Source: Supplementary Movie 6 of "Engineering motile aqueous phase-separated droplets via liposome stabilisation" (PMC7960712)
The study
The authors make cell-sized droplets of a dextran-rich solution in a PEG-rich solution, with PEGylated liposomes added as stabiliser, and test how they respond to a polymer gradient made by adding water to one side of the chamber. No living cells are involved.

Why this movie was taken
It follows two neighbouring droplets of different diameter, marked by the dashed ellipse (a drawn overlay). Standard preparation: DOPG liposomes at 0.10 mg/mL, 1 h equilibration, then 50 µL water. Single-panel fluorescence microscopy, rhodamine channel, shown in grey: signal comes from the rhodamine-labelled lipid (DOPE-Rh) in the liposomes, so brightness shows where liposomes are, not the droplet interior. The printed clock runs from 00:00 to 00:26 (read as min:s), 45 frames, about 0.6 s apart if evenly spaced. Scale bar 100 µm. The side where water was added and the delay after adding it are not stated for this movie.

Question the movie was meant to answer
How do the positions, sizes and liposome signal of the two marked droplets change over time, and does droplet size matter?

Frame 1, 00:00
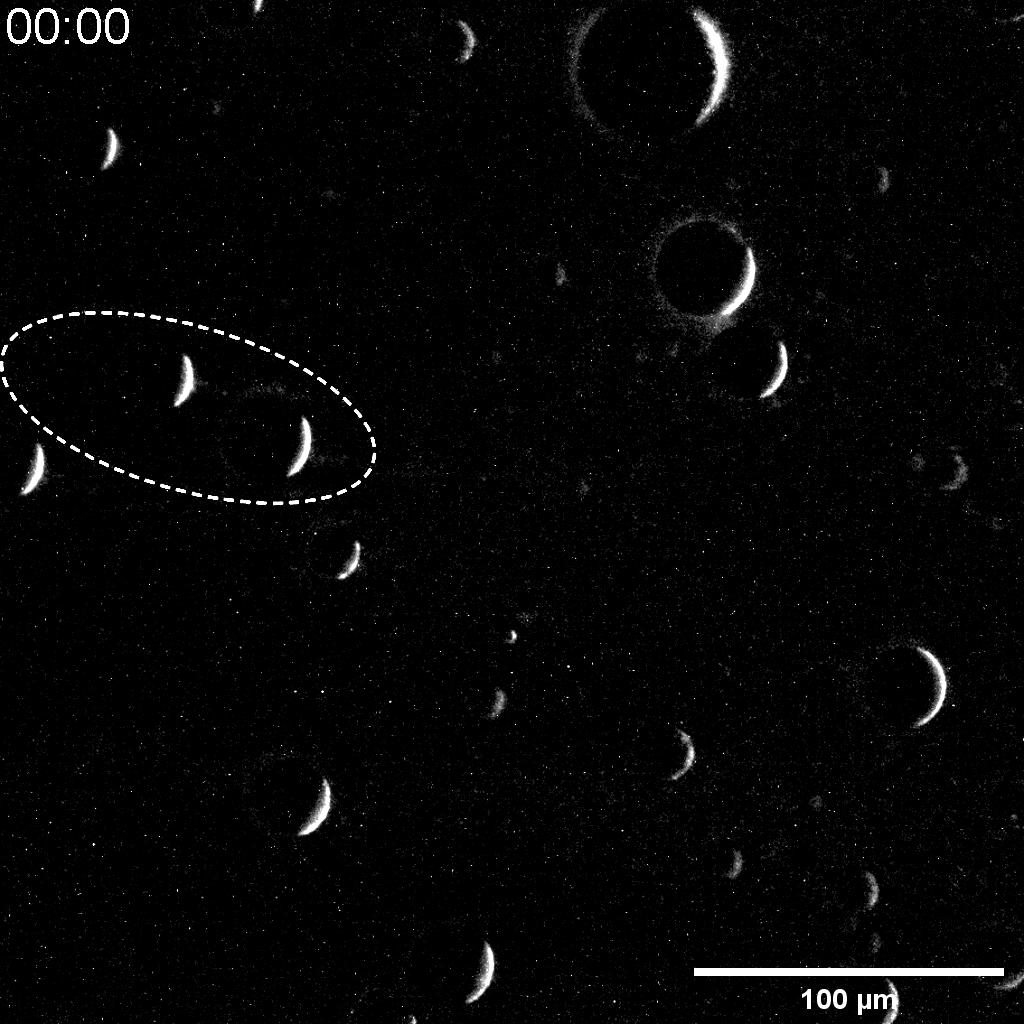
Each droplet is a dextran-rich compartment suspended in a PEG-rich solution, two water phases separated by an interface of very low tension. DOPG liposomes collect at that interface, and their charge and PEG chains probably help keep neighbouring droplets from merging. With no gradient, a droplet would be expected to carry liposomes all around its surface. Adding water to one side makes polymer concentration, and so interfacial tension, uneven around each droplet. That imbalance can drive Marangoni flow along the surface, which could both sweep liposomes toward one pole and propel the droplet. The marked pair tests whether the response depends on diameter.

The droplets are already polarised: DOPE-Rh is concentrated in crescents on the same side of nearly every droplet, whatever its size. This shared orientation points to a field-wide cue rather than interactions between neighbours. A few larger droplets keep a faint rim of liposomes around the rest of their surface, so depletion there is incomplete.

In the marked pair, the caps sit about 43 µm apart, and one droplet's cap faces roughly toward its partner. That partner is the larger droplet: its cap is longer, about 21 against 17 µm, and a very faint DOPE-Rh outline fits a diameter near 30 µm. The other droplet has no traceable outline, but its more tightly curved cap suggests only about 21-23 µm. One frame cannot show whether they are moving, and the water side is unstated.

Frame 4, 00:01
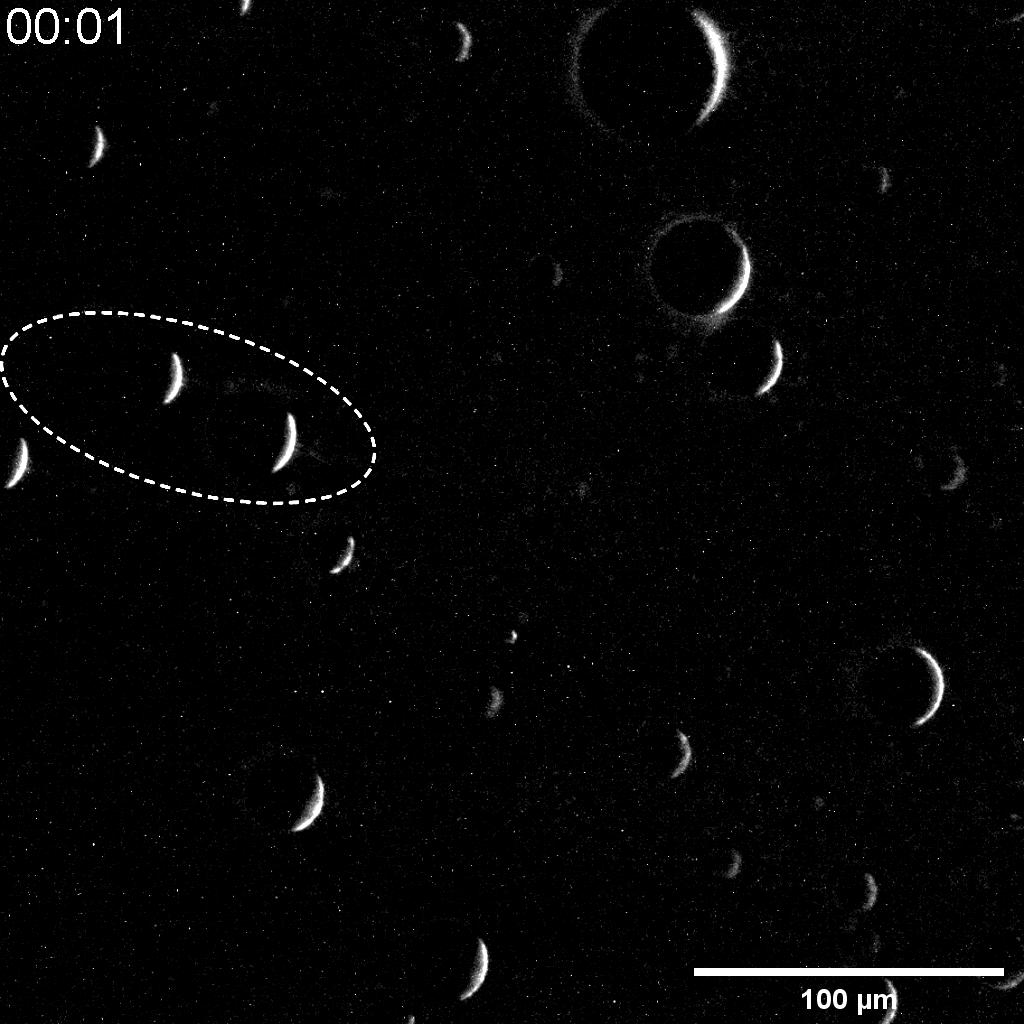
The droplets are migrating with their liposome caps at the rear. Both marked droplets move away from their DOPE-Rh crescents, the leading one by about 3.5 µm and the trailing, probably larger one by nearly 5 µm in under 2 s. Their caps have therefore drawn about 1 µm closer, a slight first hint that the larger droplet is faster.

Size cannot be the whole explanation. Droplets farther ahead in the direction of travel, with caps no longer than those of the pair, move at least as fast, while the largest droplet barely moves. Speed broadly falls off toward the trailing side of the field, so the polymer gradient may be steeper ahead, although uneven bulk flow or wall drag could also contribute.

Rear caps fit Marangoni propulsion: surface flow toward the higher-tension pole would sweep liposomes backward and push the droplet toward lower tension, presumably the diluted side. The caps keep their shape and orientation, so polarity is already established.

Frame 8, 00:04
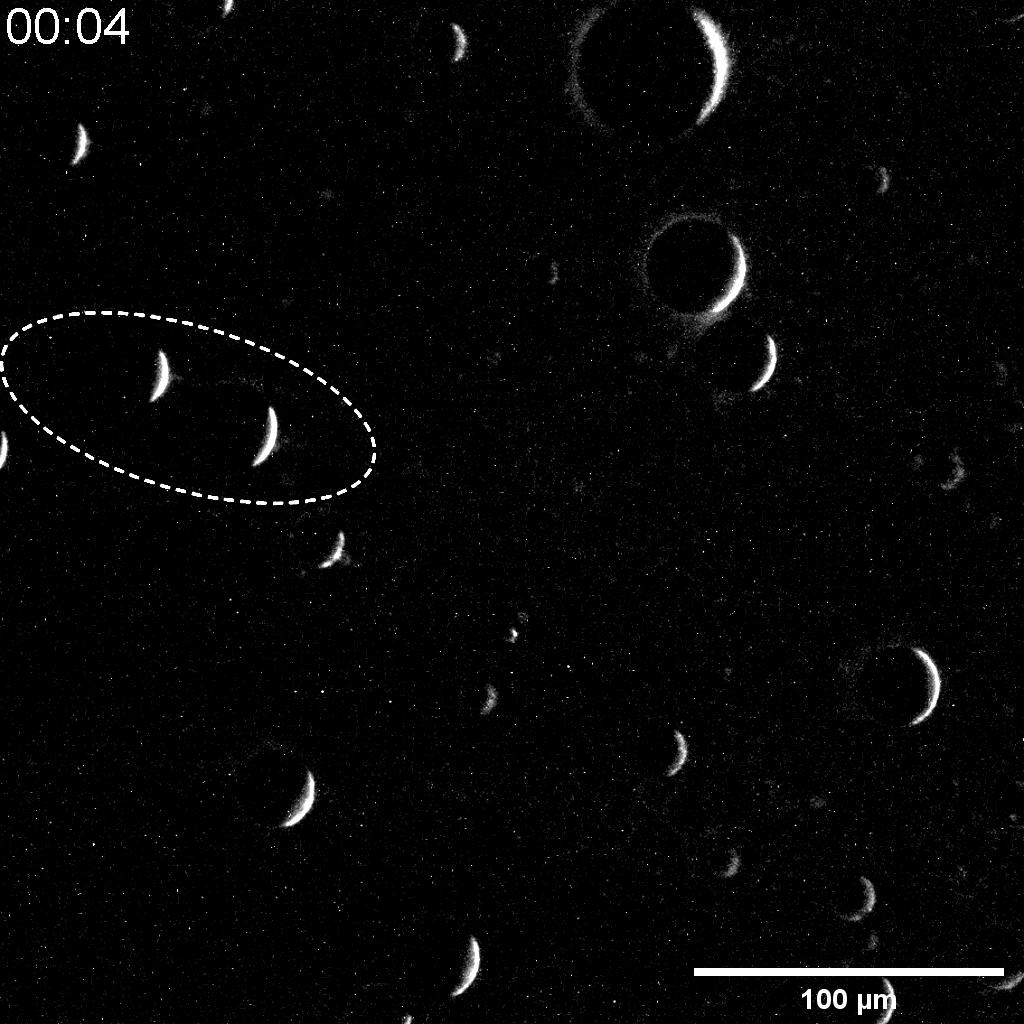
The larger trailing droplet is still gaining on its leader. Over about 2.4 s its liposome cap advances roughly 6.5 µm, against about 4.5 µm for the leader's, so the cap-to-cap distance shrinks from about 42 to 40 µm. Both speeds, near 2.7 and 1.9 µm/s, roughly match the previous interval, as expected for steady, overdamped propulsion. In classical Marangoni migration, speed rises with radius because a wider droplet spans a larger tension difference. The smaller-capped droplet just behind the pair is slower still, about 3.5 µm, which fits this. Even so, a similarly small-capped droplet farther ahead outruns the leader and the largest droplet hardly moves, so local gradient or wall drag must also matter.

Faint DOPE-Rh wisps now trail from the rear caps, clearest on the slower small droplet. Surface flow converging there may be peeling some liposomes into the wake, but the caps show no clear shrinkage or dimming, so any loss is small.

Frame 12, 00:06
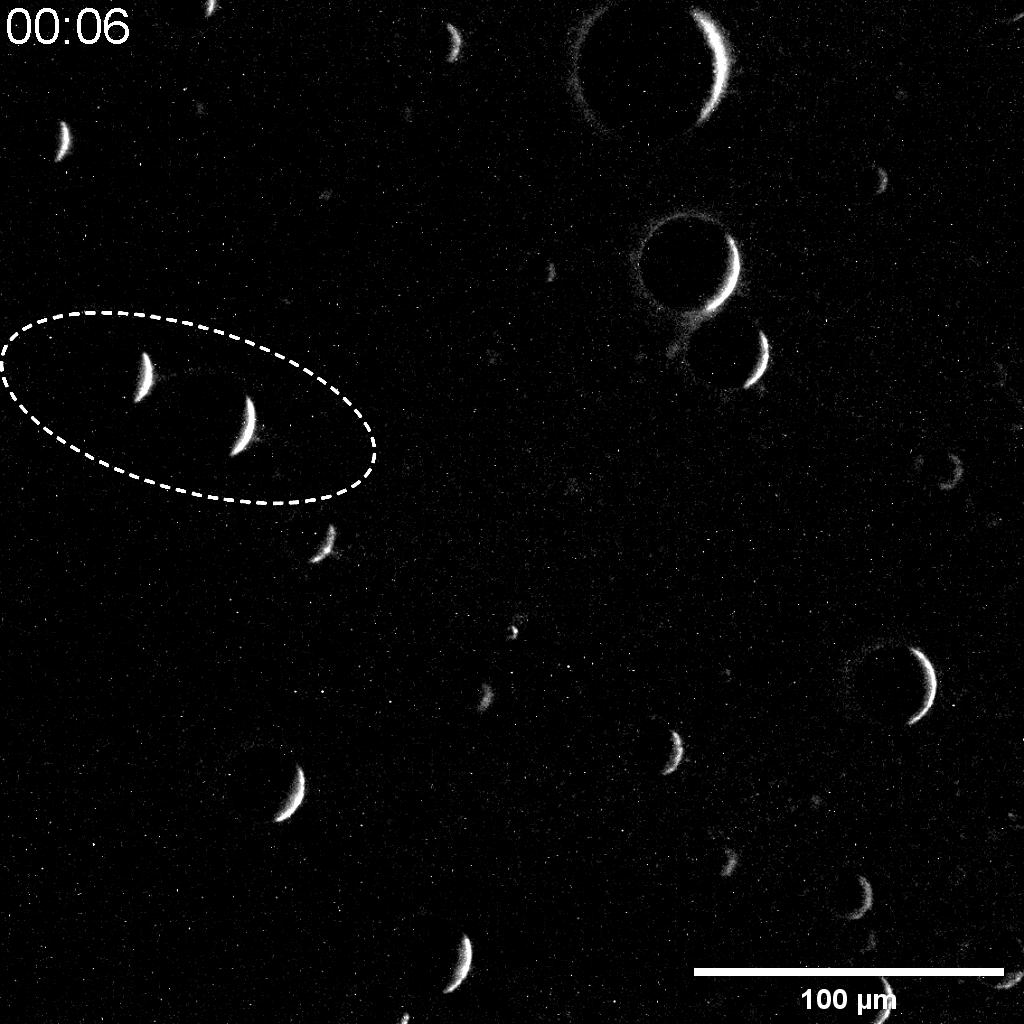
Both marked droplets surge together late in this interval, the larger follower most, so it closes faster. Over about 2.4 s its liposome cap advances about 8 µm and the leader's about 5.5 µm, narrowing the cap-to-cap distance from 39-40 to about 36 µm. In the last two steps the follower reaches about 4 µm/s and the leader about 2.7, while a small-capped droplet ahead holds near 2.3 and a droplet to the side near 1.4. The steady propulsion I suggested earlier therefore needs softening: either flow between the two droplets couples them or a local current sweeps both. A larger radius still fits the follower's greater speed.

The trailing droplet also drifts sideways toward the leader's track, while the leader drifts very slightly the opposite way. Flow around each droplet could draw them together, though neighbouring droplets share some of the trailing one's sideways drift, so the field-wide gradient or bulk flow contributes.

A faint DOPE-Rh trail runs from the leader's cap along the follower's front edge, suggesting that liposomes shed by the leader pass around its partner. Both caps stay bright and separate, with no sign of fusion.

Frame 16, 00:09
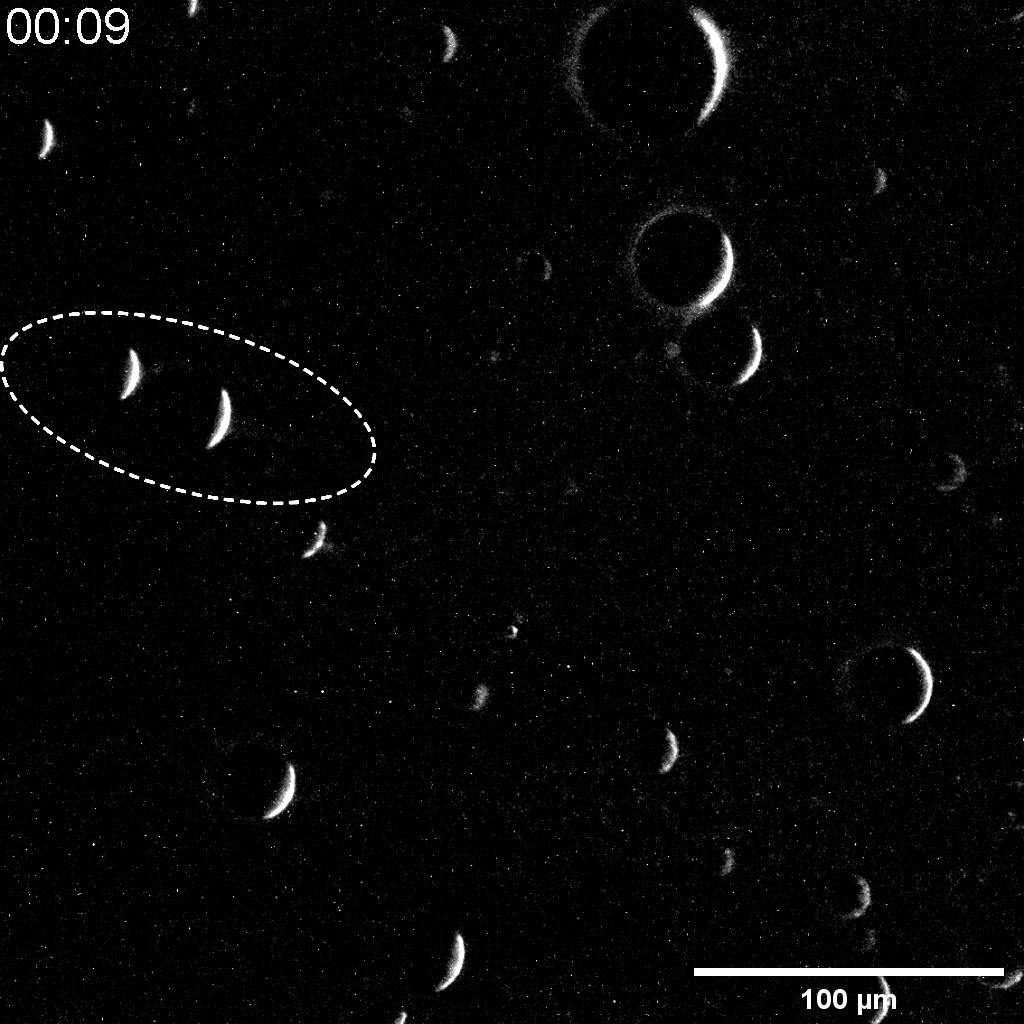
The trailing droplet keeps its speed while the leader does not, so the pair is closing fast. Over about 2.4 s the follower's liposome cap advances roughly 8 µm and the leader's about 4.5 µm, cutting the cap-to-cap distance from about 36 to 32 µm. The follower now moves nearly twice as fast, still consistent with a larger radius. However, the small-capped droplet ahead again covers about 5.5 µm, so size is not the only control.

Both droplets now drift sideways in the same direction, which weakens my suggestion that mutual flow pulls their tracks together. The follower's unlabelled front is probably close to the leader's rear, because the DOPE-Rh wisp between them has become short and compact. Yet the leader does not speed up, so there is no evidence of pushing. Both caps keep their length and brightness. Elsewhere, two apparently touching droplets travel together without fusing, suggesting that close approach alone need not cause coalescence.

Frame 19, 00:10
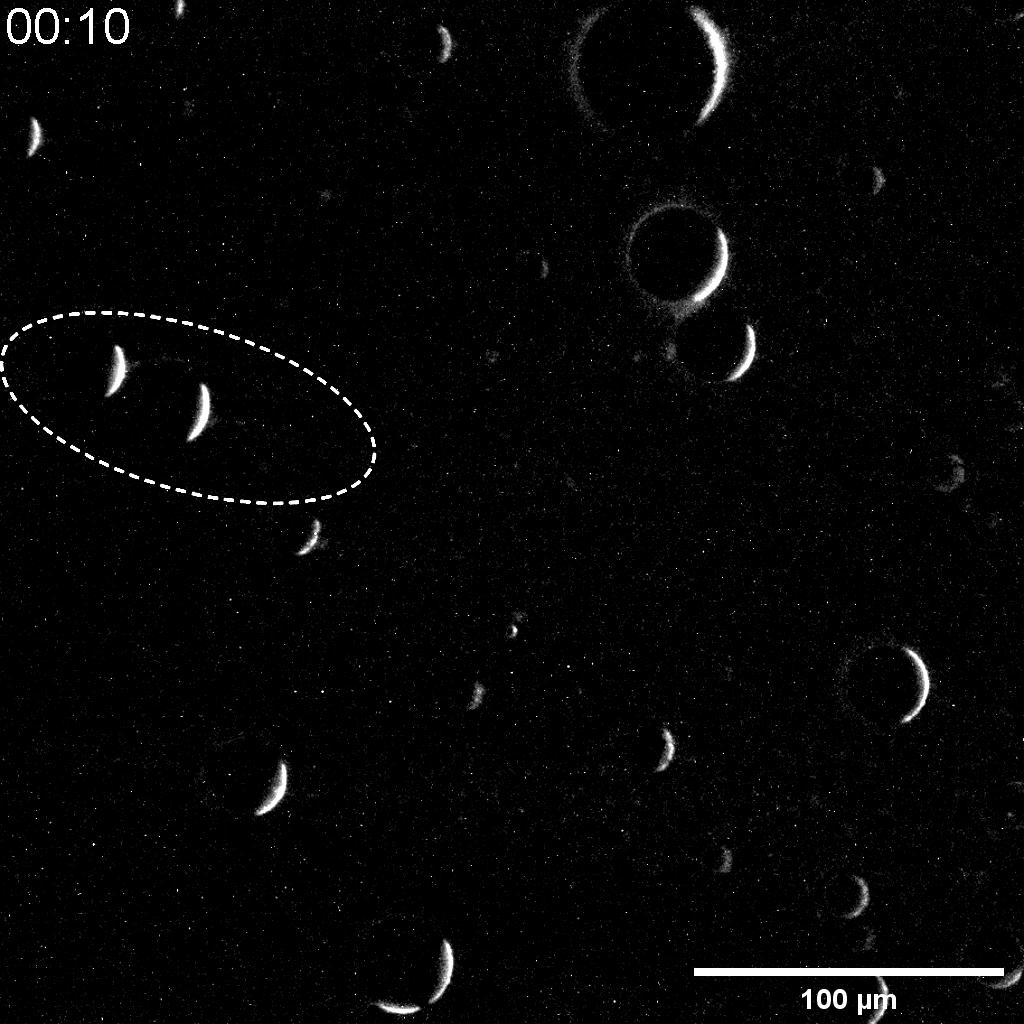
The follower is still closing on the leader, and the leader is now picking up speed. Over about 1.8 s the follower's liposome cap advances roughly 7 µm and the leader's nearly 5 µm, so their spacing falls from about 32 to 30 µm. The leader's speed rises from about 1.8 to 2.7 µm/s, while the small-capped droplet ahead holds near 2.3. With a diameter near 30 µm, the follower must now have its front almost against the leader's rear, so a local push through the thinning PEG-rich film is plausible. The follower speeds up too, to about 3.9 µm/s, and the pair surged together once before at wider spacing, so a local current shared by both is not excluded.

Well off to the side of the pair, at the edge of the field, two droplets have probably coalesced. Within about one frame their separate caps jump onto what looks like one larger outline, as two DOPE-Rh patches with a gap between them, and one patch faces away from the shared rear direction. Liposome-depleted surfaces are probably poorly protected against fusion, so the marked pair's closeness carries a real risk, yet both of its caps remain separate and bright.

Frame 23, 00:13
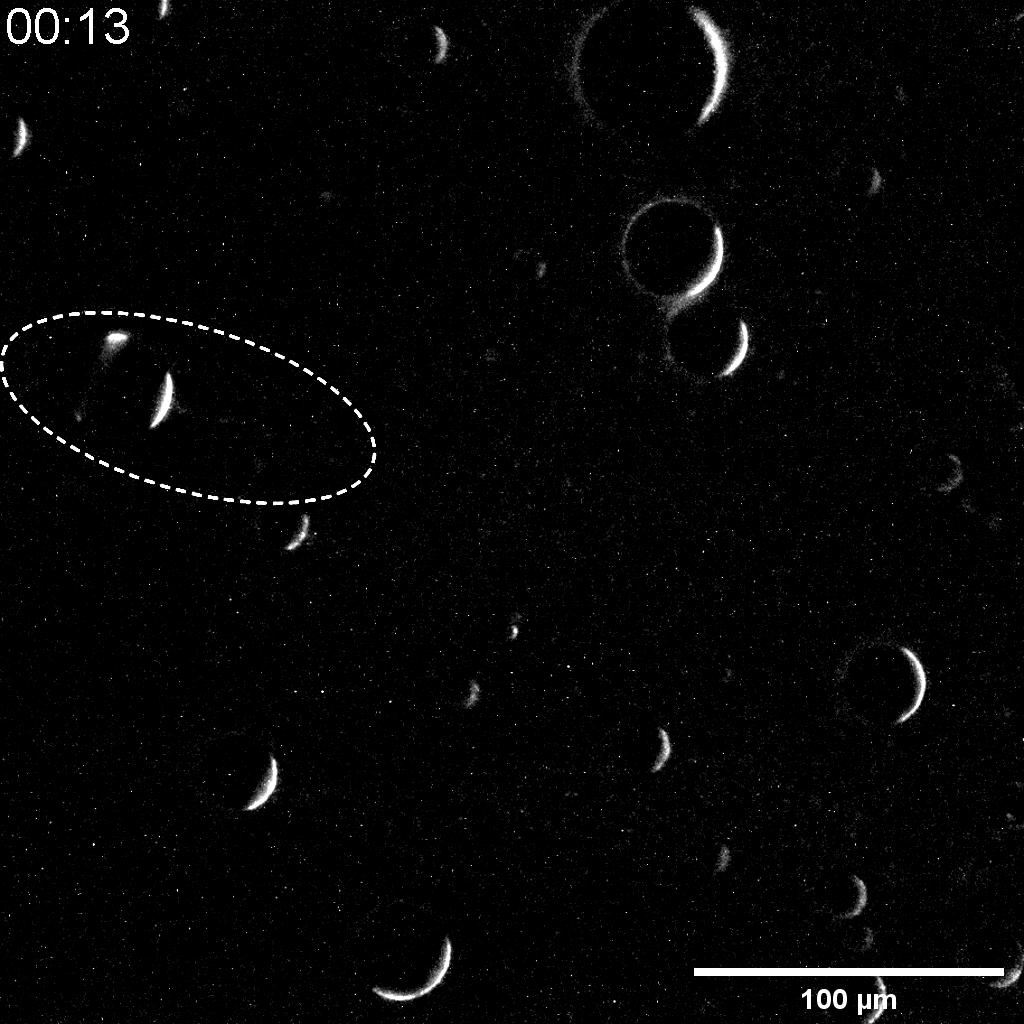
The two marked droplets have almost certainly coalesced, within about one frame (0.6 s). Before that, the pair travelled nearly in contact for about 2 s: the leader held about 2.6 µm/s while the follower eased to 3.3, and the spacing barely fell, from about 30 to 29 µm. Neighbours did not speed up, so a push through the thin PEG-rich film, or flow coupling the two, remains plausible. The leader's liposome cap then breaks open: its DOPE-Rh gathers mainly in a compact patch on one flank, with a tiny remnant on the opposite side about 28 µm away and a faint band between. The patch carries only about half the leader's former signal, so the rest has probably spread around the droplet above and below focus. The follower's cap stays intact but jumps forward about 7 µm, more than three times its usual step.

This fits a neck opening between the follower's liposome-poor front and the leader's rear, then widening and pushing the leader's liposomes aside into a ring, cut by the focal plane as patch and remnant. Interfacial tension probably pulls the follower's rear forward as the joined droplet rounds up.

The droplet that fused earlier, off to the side, offers a preview: its two patches have joined into one continuous arc, so liposomes can redistribute over a shared surface within seconds.

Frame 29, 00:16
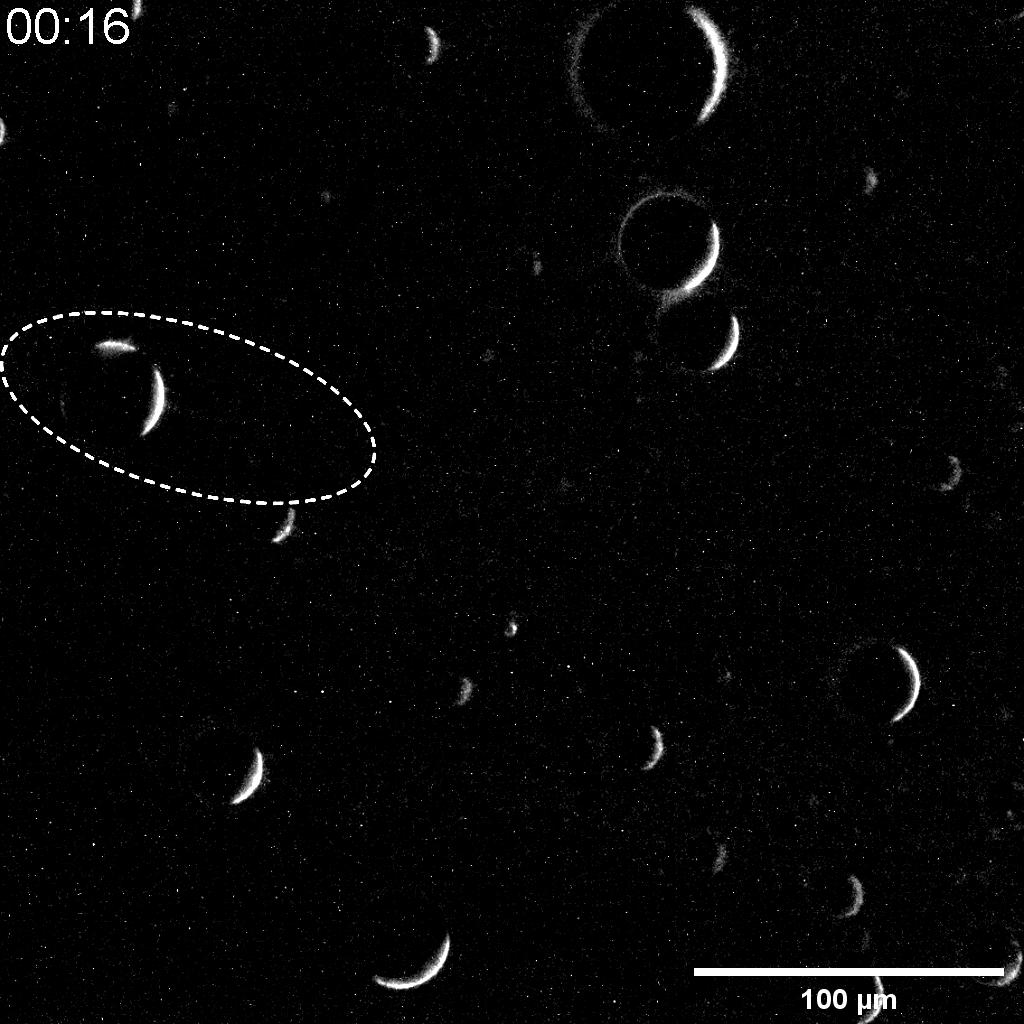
The fused droplet carries both former partners' liposomes on one shared surface, and those from the leader first slide forward, then turn back toward the rear. Coalescence looks secure: the follower's old cap, the leader's displaced patch and its fading remnant all fit a single circle about 34 µm across, already from the first moments after fusion, although the unlabelled front could still have bulged at first.

For about 1.5-2 s the leader's patch creeps roughly 2 µm toward the front and the remnant about 7 µm, while the rear stands still. This probably reflects liposomes carried along as the former leader's front relaxes into the common surface. The patch then reverses, stretching from a compact spot into an arc along the flank and moving toward the rear cap, which itself lengthens from about 19 to 22 µm. The DOPE-Rh gap between them roughly halves, to 8-9 µm, without closing. Rearward Marangoni flow is probably taking over from shape relaxation. The remnant stays near the front and fades.

The rear cap stalls for about 2 s, then advances at about 1.2 µm/s, covering only about 2.5 µm in all, while the small droplet just behind travels about 5 µm. A bigger droplet is therefore not immediately faster at its rear. Incomplete repolarisation, and any remaining shape change, may be temporarily masking propulsion.

